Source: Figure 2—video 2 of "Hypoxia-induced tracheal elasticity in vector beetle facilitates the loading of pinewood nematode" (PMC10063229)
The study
The pine sawyer beetle Monochamus alternatus carries pinewood nematodes (PWN, Bursaphelenchus xylophilus) from tree to tree inside its tracheal tubes, the air-filled tubes it breathes through. The authors ask whether carrying nematodes affects oxygen and the mechanical properties and wall structure of these tubes.

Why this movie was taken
It is a preliminary pulling test on thoracic tracheal tubes of a beetle carrying PWN. A companion movie shows the same test on a beetle without PWN. In the paper's dissections, adults are opened from the ventral side to expose the thoracic tubes. Filmed under a stereomicroscope, single view; no stain or fluorescent marker is mentioned, so colours should be those of the tissue and the lighting. The paper does not state the pulling tool, the frame interval or the scale for this movie, and no clock or scale bar is visible in the first and last frames. Many frames are repeats.

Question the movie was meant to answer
How do tracheal tubes from a nematode-carrying beetle behave when they are pulled?

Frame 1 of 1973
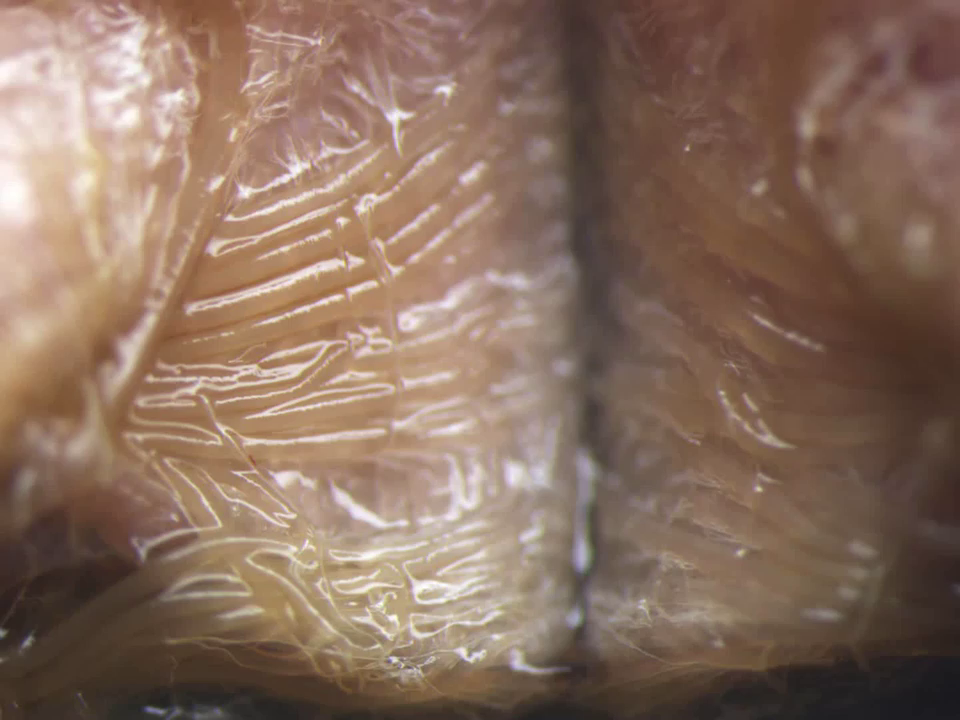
The opened thorax of a nematode-carrying sawyer beetle is at rest, before any visible pull. On each side of a dark midline cleft a fan of parallel strands lies over pinkish tissue, and on the better-focused side the strands converge on a lateral root. In the companion movie of a nematode-free beetle the same arrangement is plainly tracheal: smooth, forking, silvery tubes spread from a lateral trunk over pink, cross-banded muscle. These strands are therefore very probably tracheal tubes lying on flight muscle, although here they look wet and translucent rather than silvery. They may have lost their air to fluid or to worms, or the dissection may have wetted them; the frame cannot tell which. Slender strands crossing the fan could be finer tracheae, nerves or connective fibres.

In insects generally, air enters through spiracles and travels along branching tracheae to tracheoles beside the muscle fibres, so oxygen reaches flight muscle without relying on blood. Each trachea is an epithelial tube lined with cuticle, whose chitin-containing spiral folds, the taenidia, resist collapse while allowing the tube to bend and lengthen. PWN ride inside this air space, where they could obstruct airflow, and the tubes might respond by altering their walls.

Pulling probes how far the wall stretches, whether it recoils and when it breaks. No tool or fresh break is evident yet, and neither worms nor taenidia are resolved, so the frame gives only the unloaded anatomy.

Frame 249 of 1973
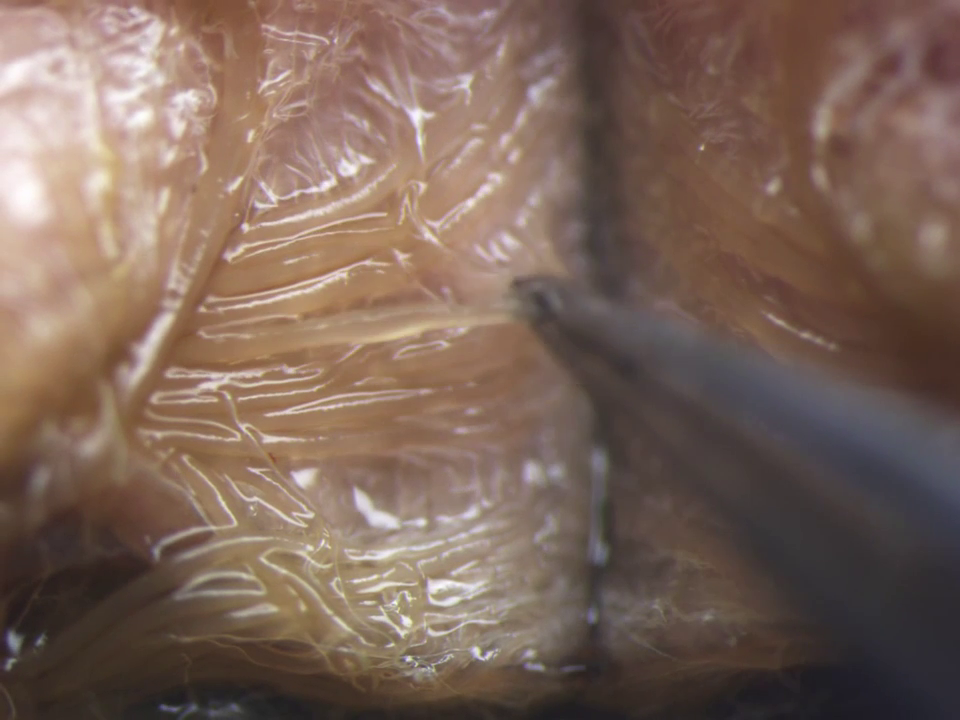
The pull has begun: fine forceps close on one tube of the fan and draw it toward the midline, so a pale strand now runs straight from the tips to the fan's lateral root. Beside it, the slender strand that crossed the fan is drawn out of line, and its lower stretch can no longer be followed. The whole thorax also shifts slightly the same way, but far less than the tips travel.

Since the grip, the distance from the root to the tips has grown by roughly two-thirds. If the grip is firm, the wall is extending: tension would first take up any slack, then spread the taenidial coils and load the thin cuticle between them. Sliding of the tube through the tips could give the same picture, so this is an upper limit on stretch rather than a measurement of it.

The strand is very probably a trachea, since it belongs to the fan that is tubular in the nematode-free companion, though its coils are not resolved. It shows no evident break and has not been released, so neither recoil nor strength can be judged yet, nor any effect of the nematodes.

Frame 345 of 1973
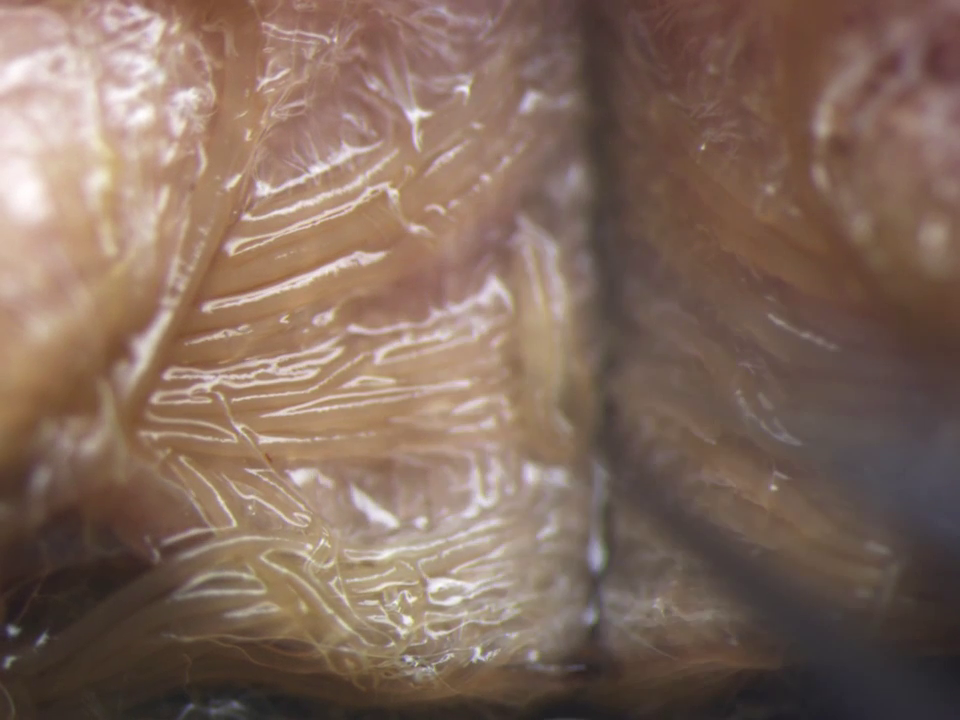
The stretched tube gives way: it stays taut through repeated tugs, reaching more than twice its root-to-tip length at the grip, and then parts between one image and the next. It is left as a short, thick, soft flap lying along the midline, with the forceps withdrawn. Where it ran, a trough now exposes pinkish tissue, probably flight muscle, while the neighbouring tubes keep their lateral attachments.

The trough begins partway along the fan, and glints on the tissue between it and the root stay where they were. The flap is also about as long as the trough. The tube therefore probably broke along its length, leaving a stub at the root, and little recoil is needed to explain the flap. How much of the extension was wall stretch is uncertain, because the tube may have slid through the tips; a thread attached to it moved much less than the tips did.

The carrier's tube is thus not unbreakable. Its ends are soft and no stiff, open stub stands up, whereas the nematode-free companion leaves rigid, square-ended stubs. A wall that has lost stiffness would look like this, but so might a tube that has lost its air.

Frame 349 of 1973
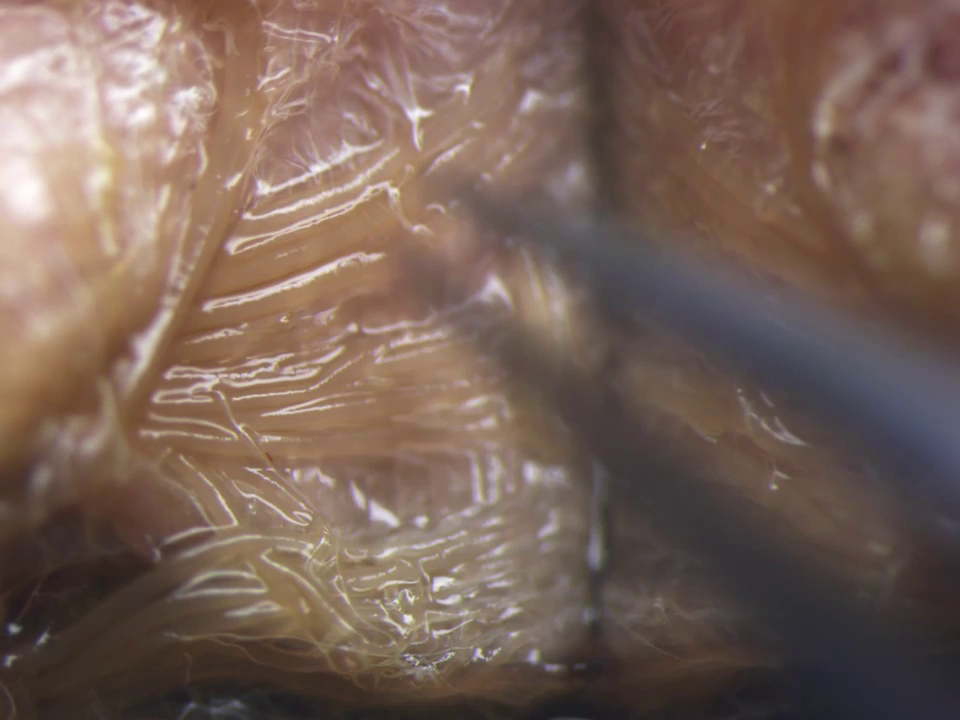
The tissue is essentially unchanged: the forceps have come back, tips apart and out of focus over the medial end of the trough, with no tissue visibly drawn toward them yet. The broken flap, where it can be seen between the tips, still lies along the midline, and the neighbouring tubes keep their lateral attachments. The dulled glints on some tubes are probably the tool's shadow, not tissue drying or relaxing.

The flap neither creeps back toward its old path nor visibly shortens further, so whatever recoil followed the break seems to be over, though this interval is too short to exclude slow relaxation. The trough also stays open, as expected if the intact tubes are held at their own ends and do not spread into the gap.

The approach probably precedes a grip on the next tube of the fan. One break in one tube says little about how the carrier's tubes generally behave.

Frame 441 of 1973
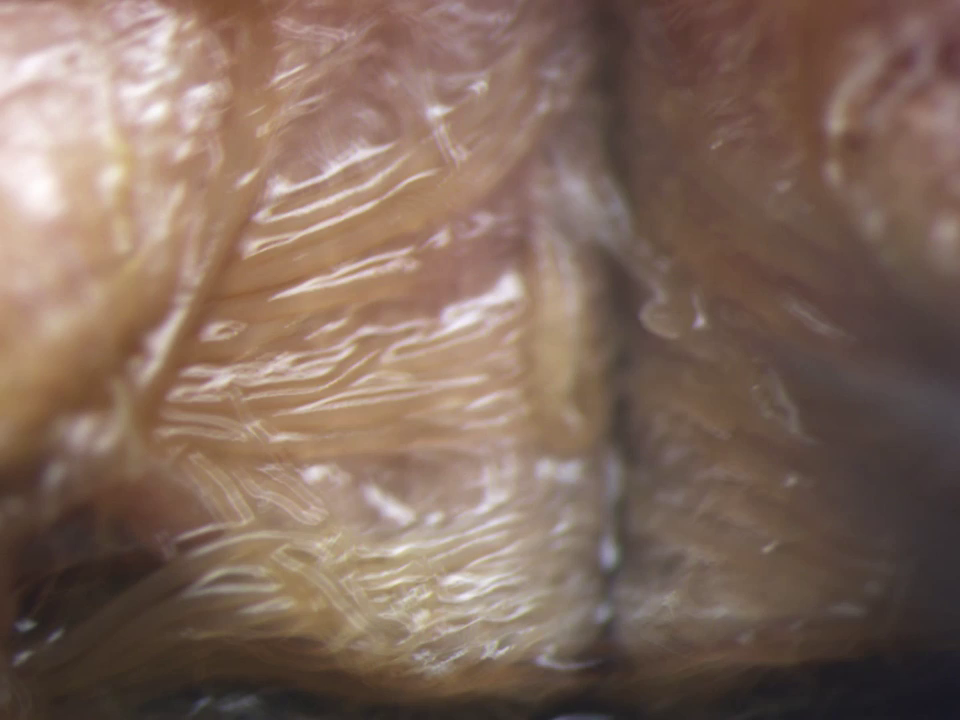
A second tube, beside the trough, is pulled and parts, while the filmy tissue around it keeps stretching. The forceps close on the tube and draw it taut toward the midline. It first loses its breadth, so that only a thin line still runs to its lateral part, and then that line goes too. A pale, filmy web on the anterior side stays attached and stretches into a fan converging on the tips. Once let go, the web slackens into a soft tag that lies across the midline cleft and ends in a rounded, wet-looking tip.

The tube and the web thus fail differently: the tube parts while the web keeps extending, as connective tissue or a mesh of fine tracheal branches might. The last thin thread suggests that the tube did not snap cleanly through at once; a strip of wall or an attached fibre may have held longest. The tag does not return to its starting place, so it was torn free, permanently stretched or held by surface fluid.

More of the pinkish muscle beneath now shows at the medial end of the trough. No stiff, square-ended stub is left, unlike the nematode-free companion, but the resting tube's wet, translucent look makes its broken end hard to find.

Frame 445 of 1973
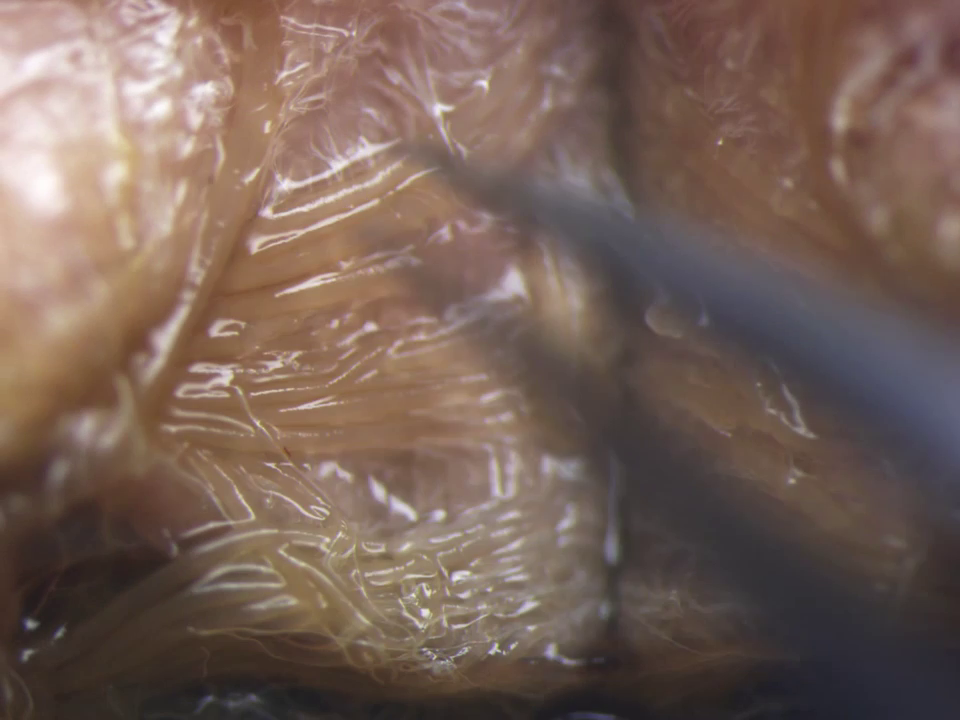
The tissue holds its new arrangement between pulls: the forceps have returned with their tips apart, straddling the medial part of the tubes beside the opened trough, and nothing is yet drawn toward them. The rounded tag still lies across the midline cleft and has not crept back, so any fast recoil is over; tearing, lasting stretch or adhesion by fluid could each hold it there.

Sharper focus now resolves fine, curling threads along the posterior cut edge and slender strands crossing the paler posterior tubes. Their curled, slack course shows that they carry little tension. Fine tracheal branches, connective fibres or nematodes released by cutting could all look like this, and this interval is too short to show whether any of them moves by itself.

The next grip will probably take another tube of the fan. None is loaded here, so this interval adds nothing on wall strength or on the nematodes' effect.

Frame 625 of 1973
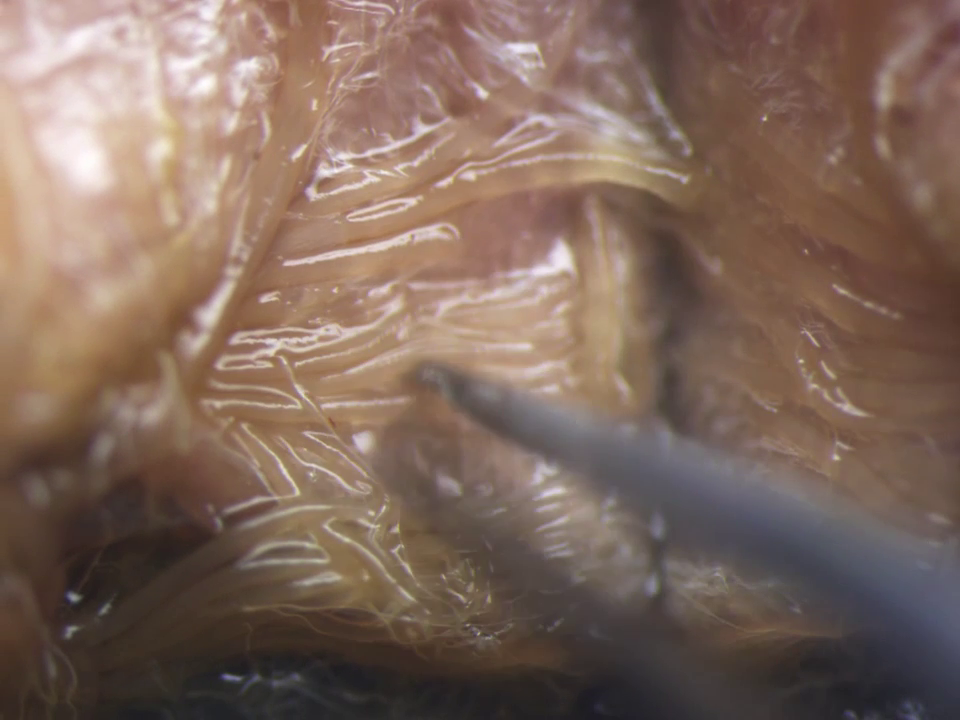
A third tube yields without parting laterally. The forceps take it just anterior to the trough, swing it posteriorly, then draw it over the midline cleft; it straightens, gathering the filmy web into a taut fan, yet stays continuous with its lateral part. Let go, its medial end slips back only slightly and the tube lies slack and bowed across the midline. Its medial hold has probably torn, leaving the lateral one intact, the reverse of the first two pulls. The small retraction suggests that it mostly slid free or stayed stretched rather than storing elastic tension, though fluid adhesion could also hold it there.

Fine lengthwise lines show in the taut part. They could be folds in a slack wall drawn tight, several narrow tubes side by side, or worms lying along the lumen, and these cannot be separated here. Moving the tube exposes more of the pinkish muscle beneath.

The forceps grip the same region again without drawing anything out, then shift to the fan's posterior edge with tips apart. Bending and sideways pulling without fracture suggest a pliable wall in this carrier; in the nematode-free companion, the pulled tubes stay stiff enough to leave projecting stubs.

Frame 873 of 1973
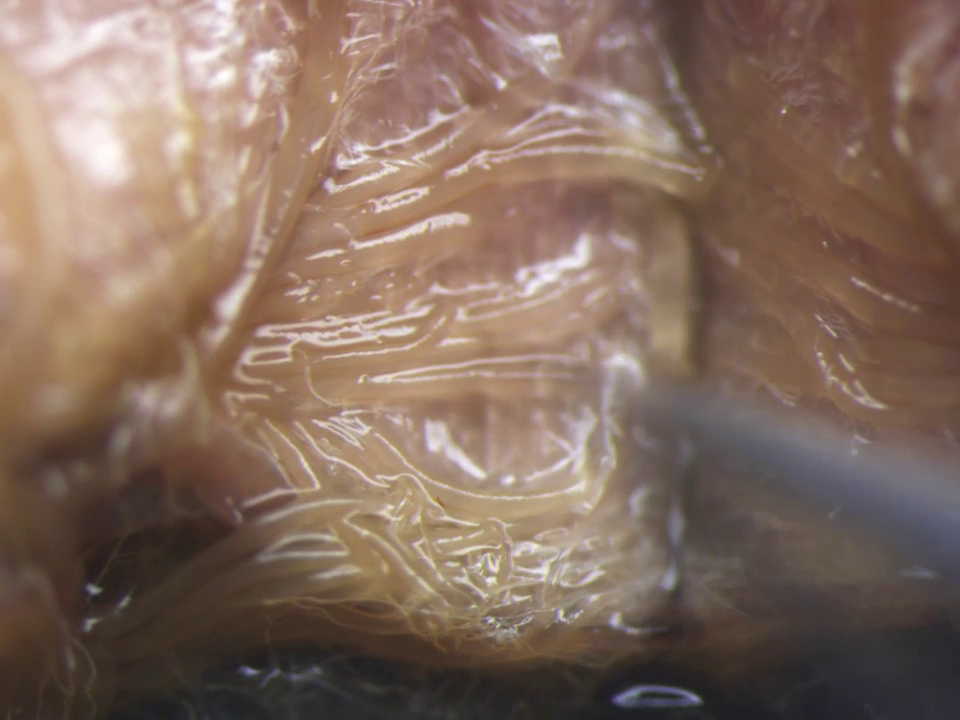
The fan opens at a second place as its posterior tubes are pulled, and they hold laterally. The forceps first draw a pale tube toward the midline, and then drag tissue posteriorly at the medial side of the gap, where wispy strands stretch out behind the tips. A smooth, bowed tube is left along the gap's posterior border. A pigmented speck that had sat at the fan's edge now lies on that border, so tissue has moved there bodily. The slack curve shows that the tube has lost medial support but not its lateral hold.

The next tube is then drawn medially and becomes straight and translucent, with filmy strands gathered at the tips. Its tip travels much farther than the thorax shifts, so the tube stretches or slides free medially. Once released, it lies close to its earlier path, showing some recovery, though fluid and neighbouring tissue could help settle it there.

The exposed pinkish floor shows faint bands across the fan's grain, as does the muscle under the tracheae in the nematode-free companion. The pulled tube's smooth outline fits a trachea, though no taenidia are resolved. This carrier's tubes thus bear repeated loading without visible fracture in this interval, but the grip's slippage leaves their extensibility unmeasured.

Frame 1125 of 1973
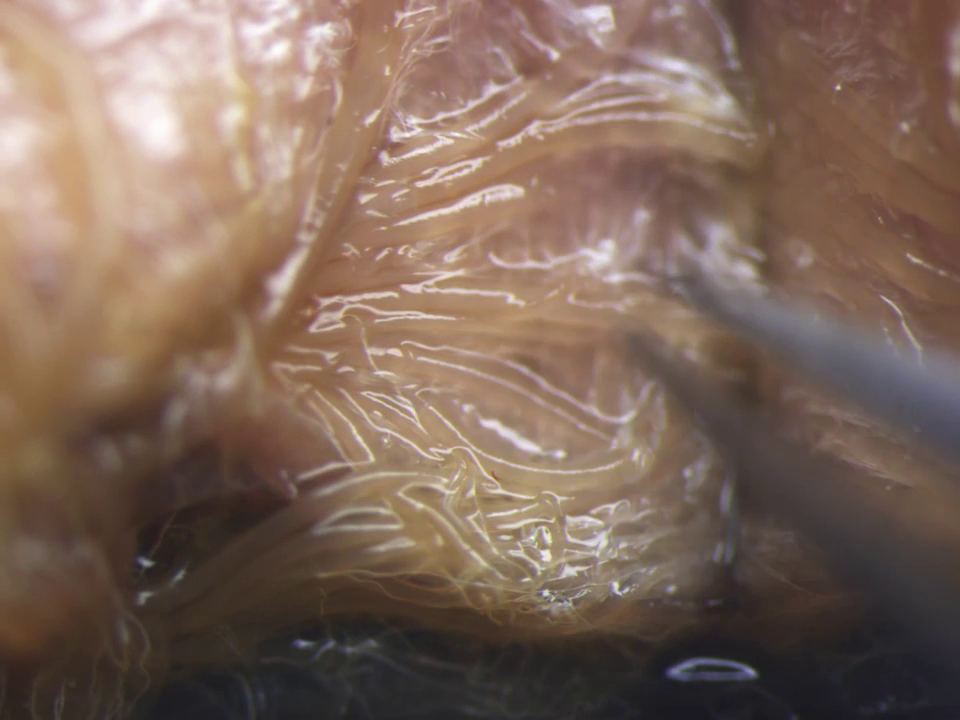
The tubes bridging the two gaps keep their lateral hold through two more pulls and loosen medially. As the forceps shift between grips, the last pulled tube drops into the posterior gap, where it lies slack with its two edges outlined. On the first pull, another strand straightens into a pale band reaching past the midline, with fine parallel lines along it: either narrow tubes side by side, or folds or worms inside one. Most of it then slackens while a thin thread still spans the cleft to the tips, which may be a strip of wall, a fine trachea, a wisp of connective tissue or a string of fluid.

The second grip, slightly anterior, lifts a broader translucent band, which slackens but still spans the window once the forceps open. Relaxing without parting suggests some elastic recoil, though slack, fluid and tethering could also do it.

Two loadings thus pass without a visible lateral break. That fits a pliable tracheal wall, but no taenidia or lumen are resolved, and the medial loosening means that part of the pull was spent freeing the tubes rather than stretching them.

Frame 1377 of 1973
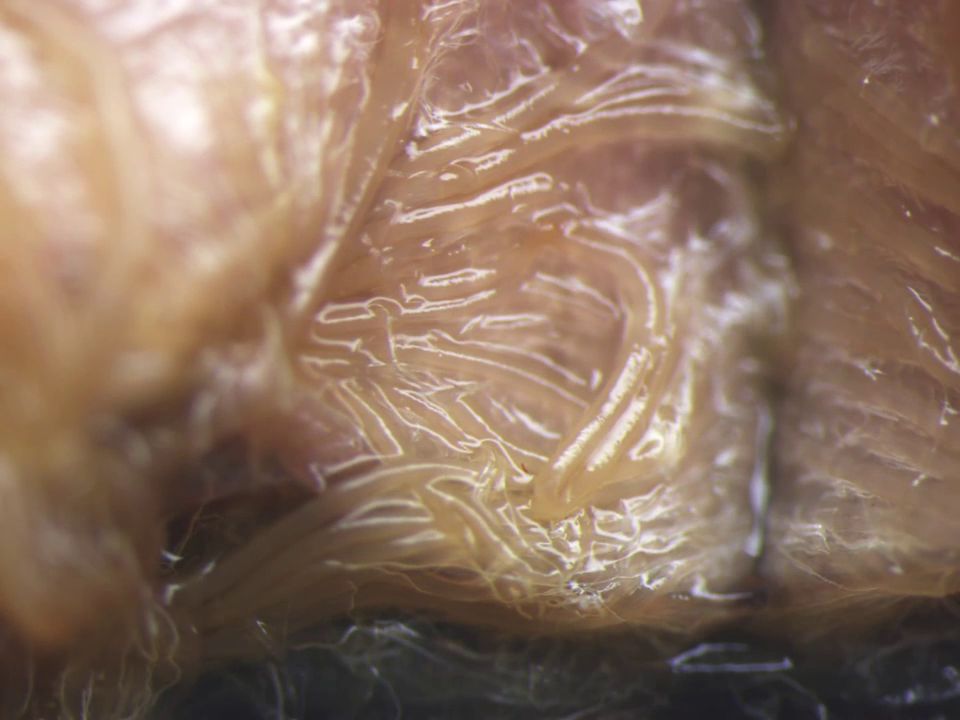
A thick band, probably one or more tracheal tubes, is freed medially and folded back, so the two gaps join into one window onto the muscle beneath. It first draws taut toward the midline, and a darker, pigmented spot appears partway along it. It then arches posteriorly with the forceps. Once let go, it lies as a thick curved band over the medial ends of its neighbours, its rounded tip on the posterior tubes. It stays put, neither straightening nor creeping back, so it stores little elastic tension in this pose, or fluid holds it down. On the anterior side it runs through the pigmented spot into the fan, so its lateral hold has probably survived.

The band's edges show fine, regular serrated glints, and a neighbouring anterior tube shows them too. Taenidia could give them, and so could wrinkling of a slack, wet wall; the spacing is too fine to decide.

A tube that can be bent into a tight arch and remain so is soft in bending. In the nematode-free companion, by contrast, the broken tubes keep projecting as stiff stubs. The pigmented spot may be a bruise left by the grip or a natural mark, and it offers a fixed point for judging later stretch.

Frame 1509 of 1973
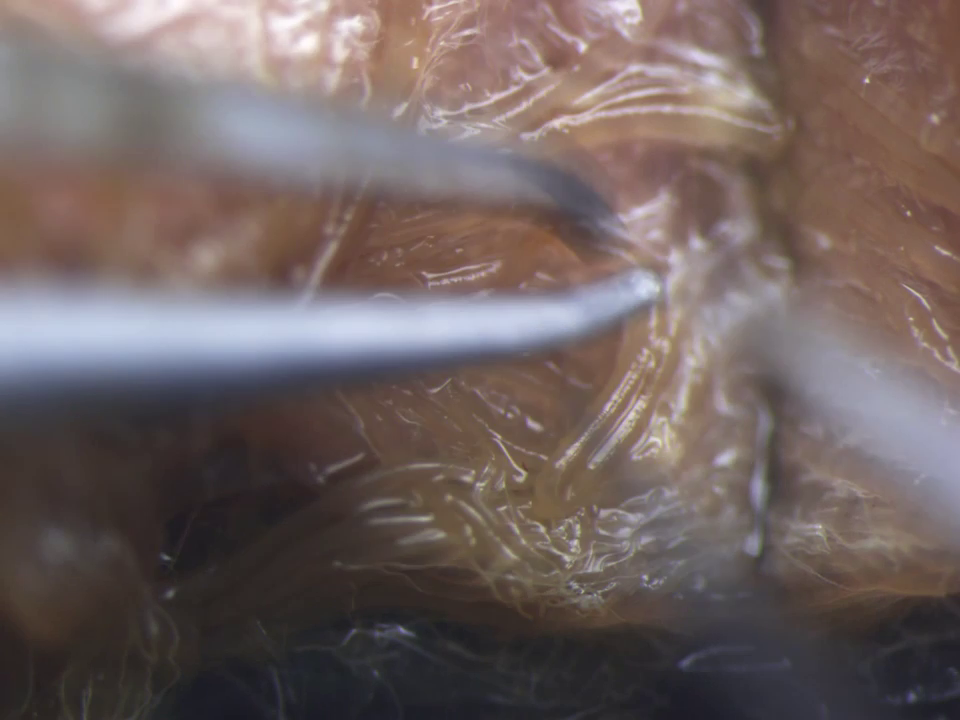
The tissue holds its new arrangement through a rest, so whatever fast recoil followed the last pull is over. The folded band keeps its curve, the window stays open, and the tubes bordering it neither close in nor tighten. Slack, soft tubes held by surface fluid would behave this way, as would a band that still has an attachment but carries little tension. The pigmented spot on the band also keeps its place.

A new pair of forceps then reaches in from the lateral side, its tips at the medial edge of the window beside the arch of the band, while the other pair approaches across the midline, out of focus. In the tools' shade, the band's serrated glints break into closely spaced beads. This fits fine, regular surface folds, which could be taenidia or wrinkles of a slack wall, and no lumen is seen.

Two tools could hold a tube at both ends, so that stretch would be separated from movement of the whole thorax; one may instead simply steady the tissue. Nothing is visibly drawn taut yet, so this interval shows only that the bent tube does not spring back.

